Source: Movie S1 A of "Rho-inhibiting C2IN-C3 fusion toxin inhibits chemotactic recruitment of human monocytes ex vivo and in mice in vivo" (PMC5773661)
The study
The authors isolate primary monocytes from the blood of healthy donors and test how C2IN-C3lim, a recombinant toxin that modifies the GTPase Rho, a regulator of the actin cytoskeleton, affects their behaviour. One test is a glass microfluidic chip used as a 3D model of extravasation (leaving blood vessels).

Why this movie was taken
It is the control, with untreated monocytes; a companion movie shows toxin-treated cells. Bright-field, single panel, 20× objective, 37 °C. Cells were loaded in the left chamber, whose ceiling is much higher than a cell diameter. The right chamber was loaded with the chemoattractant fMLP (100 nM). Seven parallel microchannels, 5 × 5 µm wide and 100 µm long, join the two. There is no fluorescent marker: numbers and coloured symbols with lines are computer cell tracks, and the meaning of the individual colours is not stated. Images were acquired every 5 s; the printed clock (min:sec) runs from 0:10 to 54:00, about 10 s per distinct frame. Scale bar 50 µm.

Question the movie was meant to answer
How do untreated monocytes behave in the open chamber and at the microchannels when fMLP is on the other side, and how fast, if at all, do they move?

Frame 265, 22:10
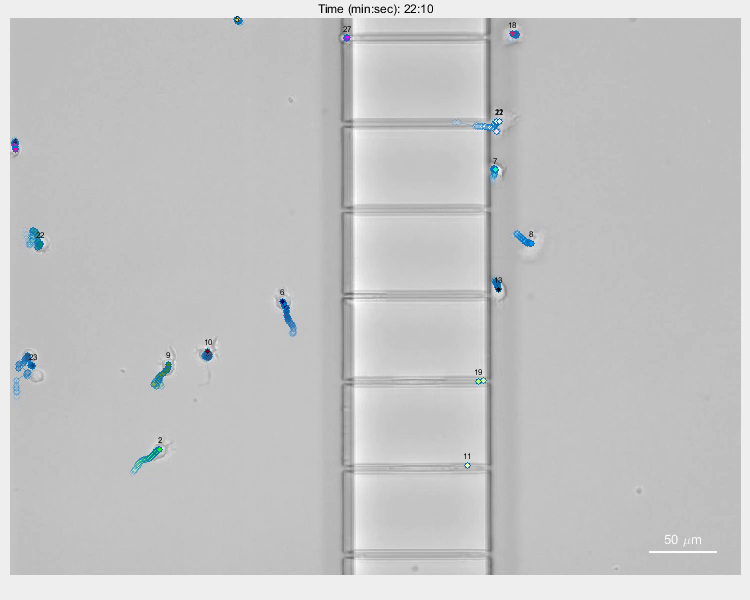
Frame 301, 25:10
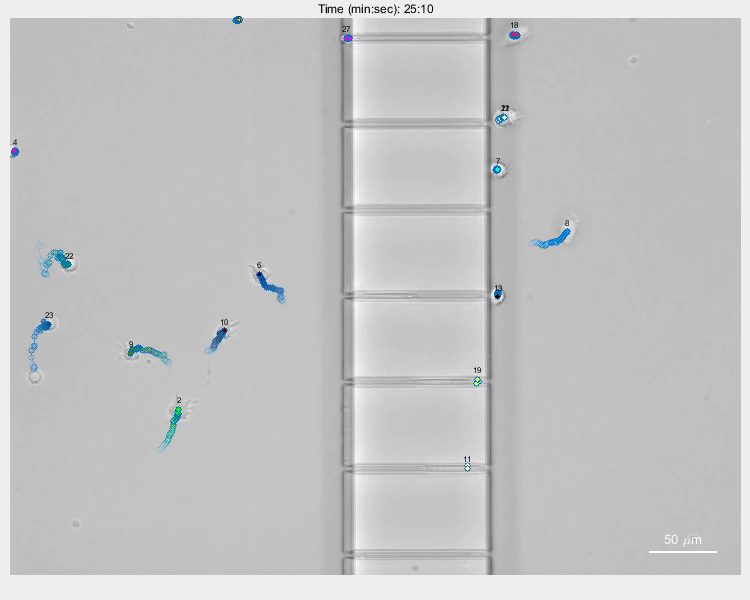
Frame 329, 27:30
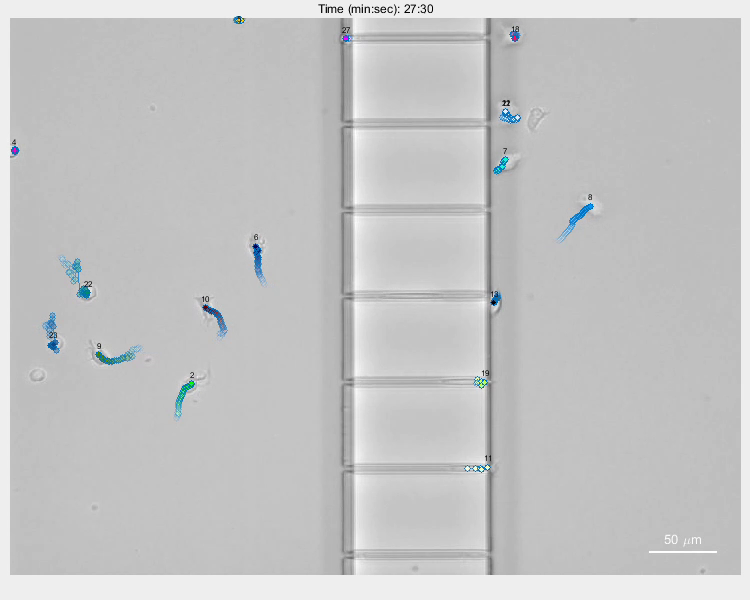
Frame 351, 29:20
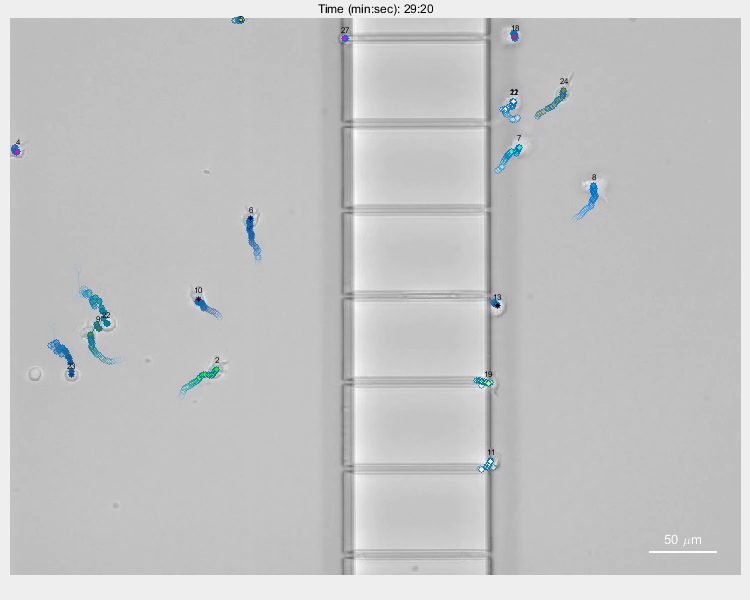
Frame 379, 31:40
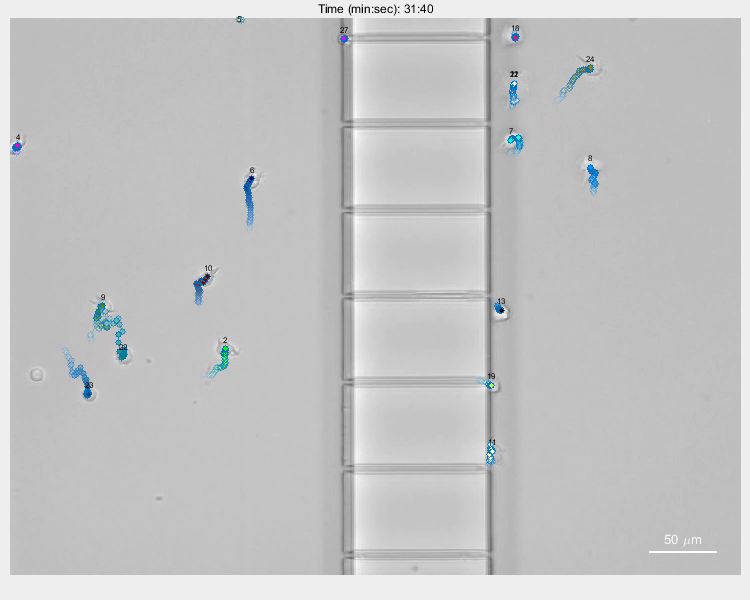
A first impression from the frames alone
Crawlers in both chambers share a bias along the wall toward the first-channel end, opposite to the drift of loose cells. The notes looked for headings toward the channels and found none in common. Net positions show a different pattern. Between about 22:10 and 34:20, all four long-tracked floor crawlers (2, 6, 9, 10) end roughly 70-105 µm nearer the first-channel end. Their displacements toward or away from the channels have mixed signs and nearly cancel. Newcomer 26 crawls the same way, and beyond the channels 8, 24 and the former pair cell also gain in that direction for part of the period. Rounded 22 and 23 meanwhile drift the opposite way, and the channels and a stationary round cell do not move, so stage drift is excluded. A cue along the wall could explain this: upstream crawling against weak flow (known for some leukocytes on integrin ligands), or a temperature, chemoattractant or substrate gradient along the chip. One caution is that cell 6 already moved this way before about 20:00, when loose cells drifted in the same direction, which weakens simple upstream guidance. With so few cells, chance remains possible.

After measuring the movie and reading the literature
Monocytes briefly crawl one way along wall
In one control movie, seven of seven spread monocytes that crawled freely between 22 and 34 minutes moved toward the same end of the wall, but the trend faded soon after, no cause was tested, and chance alignment of a few persistent cells is the leading explanation.

No test here can establish a cause: the needed replicate chips, no-fMLP chips and reversed flow do not exist in this paper's files. What can be checked is the movement.

The shared heading is real for a limited time. Between 22 and 34 min, 7 of 7 spread, freely crawling monocytes moved toward the first-channel end: four in the loading chamber (65-106 µm) and three in the fMLP chamber (41-75 µm). Movements toward or away from the channels nearly cancel in the loading chamber. Bodies and labels agree and the chip shifts under a pixel. If wall-hugging and round cells are counted too, it is 8 of 13.

It does not last. The mean is about +25 µm per 6 min from 18 to 36 min, +4 at 36-42 min, and about -10 afterwards. Cells 2, 6 and 8 turned back, so the claim through frame 480 fails.

Drifting particles test the upstream-crawling idea, but not cleanly. The left chamber streamed up for 12 min and stalled near 18 min. Then 5 of 5 upper-field left particles drifted down, while lower ones, nearer most of the crawlers, moved mainly sideways. In the right chamber three particles moved right and slightly up, but one of them later fell. Only one clear particle lies near the right crawlers in the window, and it moves with them. After 36 min the upper-left drift continues but the bias is gone. Together with very weak flow, this makes upstream guidance unlikely (about 10%), not excluded. The review I opened reports no upstream migration by monocytes.

Could it be chance? Cells keep direction for minutes, so twelve minutes holds few independent choices. Rotating whole tracks, with free choice of window and direction, gives p of 0.011 for four cells, 0.005 for seven and 0.025 for eleven. A fitted persistent walk gives 0.02-2.6% for the four-cell mean, depending on persistence. Those values speak against chance, but the pattern was noticed by eye, in one chip, and was lost later. Short observation is known to make undirected walkers look directed. I put chance at about 55% and a temporary chemical gradient along the wall at about 20%; the rest is spread over flow, temperature, substrate and neighbours.

The toxin-treated movie shows no bias, but its cells hardly move. The paper plots speed only (Fig. 5), though its Methods list "target focus towards other chamber".

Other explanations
A. Upstream crawling against flow (about 10%). For: 5 of 5 upper-field left particles and round 22, 23 go down while left crawlers go up. Against: the one clear tracer near the right crawlers in the window goes up with them; cell 6 crept up while early left flow was up; after 36 min upper-left drift is still down, near 0.3 µm/s, but the bias is gone. Wall stress by my estimate is of order 0.001 dyn/cm2, versus 8 in the T-cell work. Not excluded: few right tracers, and almost none beside cells 2, 9 and 10.
B. Pushed by flow (about 3%). Against: cells have leading fronts and left upper drift is opposite.
C. Along-wall chemical gradient in both chambers (about 20%). For: same sign in both; early left-up and right-down flows could tilt fMLP that way. Against: diffusion over 300 µm takes minutes (estimate), left flow stalled before the bias peaked. No readout.
D. Temperature, substrate or tilt (about 7%). A lasting cue should persist; it did not.
E. Neighbour effects (about 5%). Not tested.
F. Stage drift or tracker error: excluded.

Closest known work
Nearest: PMC4334969 (opened), directional analysis of T-cell tracks. Same: short observation can make non-directional walkers look directional, and passive particles should be used to check drift. Differs: lymph-node T cells in 3D. Left as new: only this instance, untreated monocytes in a two-chamber chip.
PMC10651737 (opened), upstream-migration review. Same: leukocytes crawling against flow. Differs: ICAM-1 surfaces, 8 dyn/cm2 or 800 per s; neutrophils need Mac-1 blocked; says no work had shown it for monocytes on endothelium. This movie does not supply that proof.
PMC8033042 (opened), T cells in a CCL19 gradient mostly chemokinetic. Same: fast movement with weak heading to the source. Differs: cell, ligand, assay; no off-axis bias.
Abstract only: PMC13741953, PMC6527389, PMC10503216 (upstream crawling), PMC4052238 (shear and neutrophil activation).

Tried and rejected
Early velocimetry mixed crawlers and track markers with particles (including a false 65 px/frame). The cleaner fragment counts still counted one particle many times; chaining replaced them and weakened my first claim that drift ran opposite ways in the two chambers: it holds only for upper-field particles, on three particles at most on the right. Tracks of 6 and 9 break at meetings and were joined by hand; 28 and 29 were not used for statistics. My first statement that crawlers sped up together near 18 min was too tight: speeds rise between about 15 and 25 min, 6 gradually and earlier, 9 and 10 later.

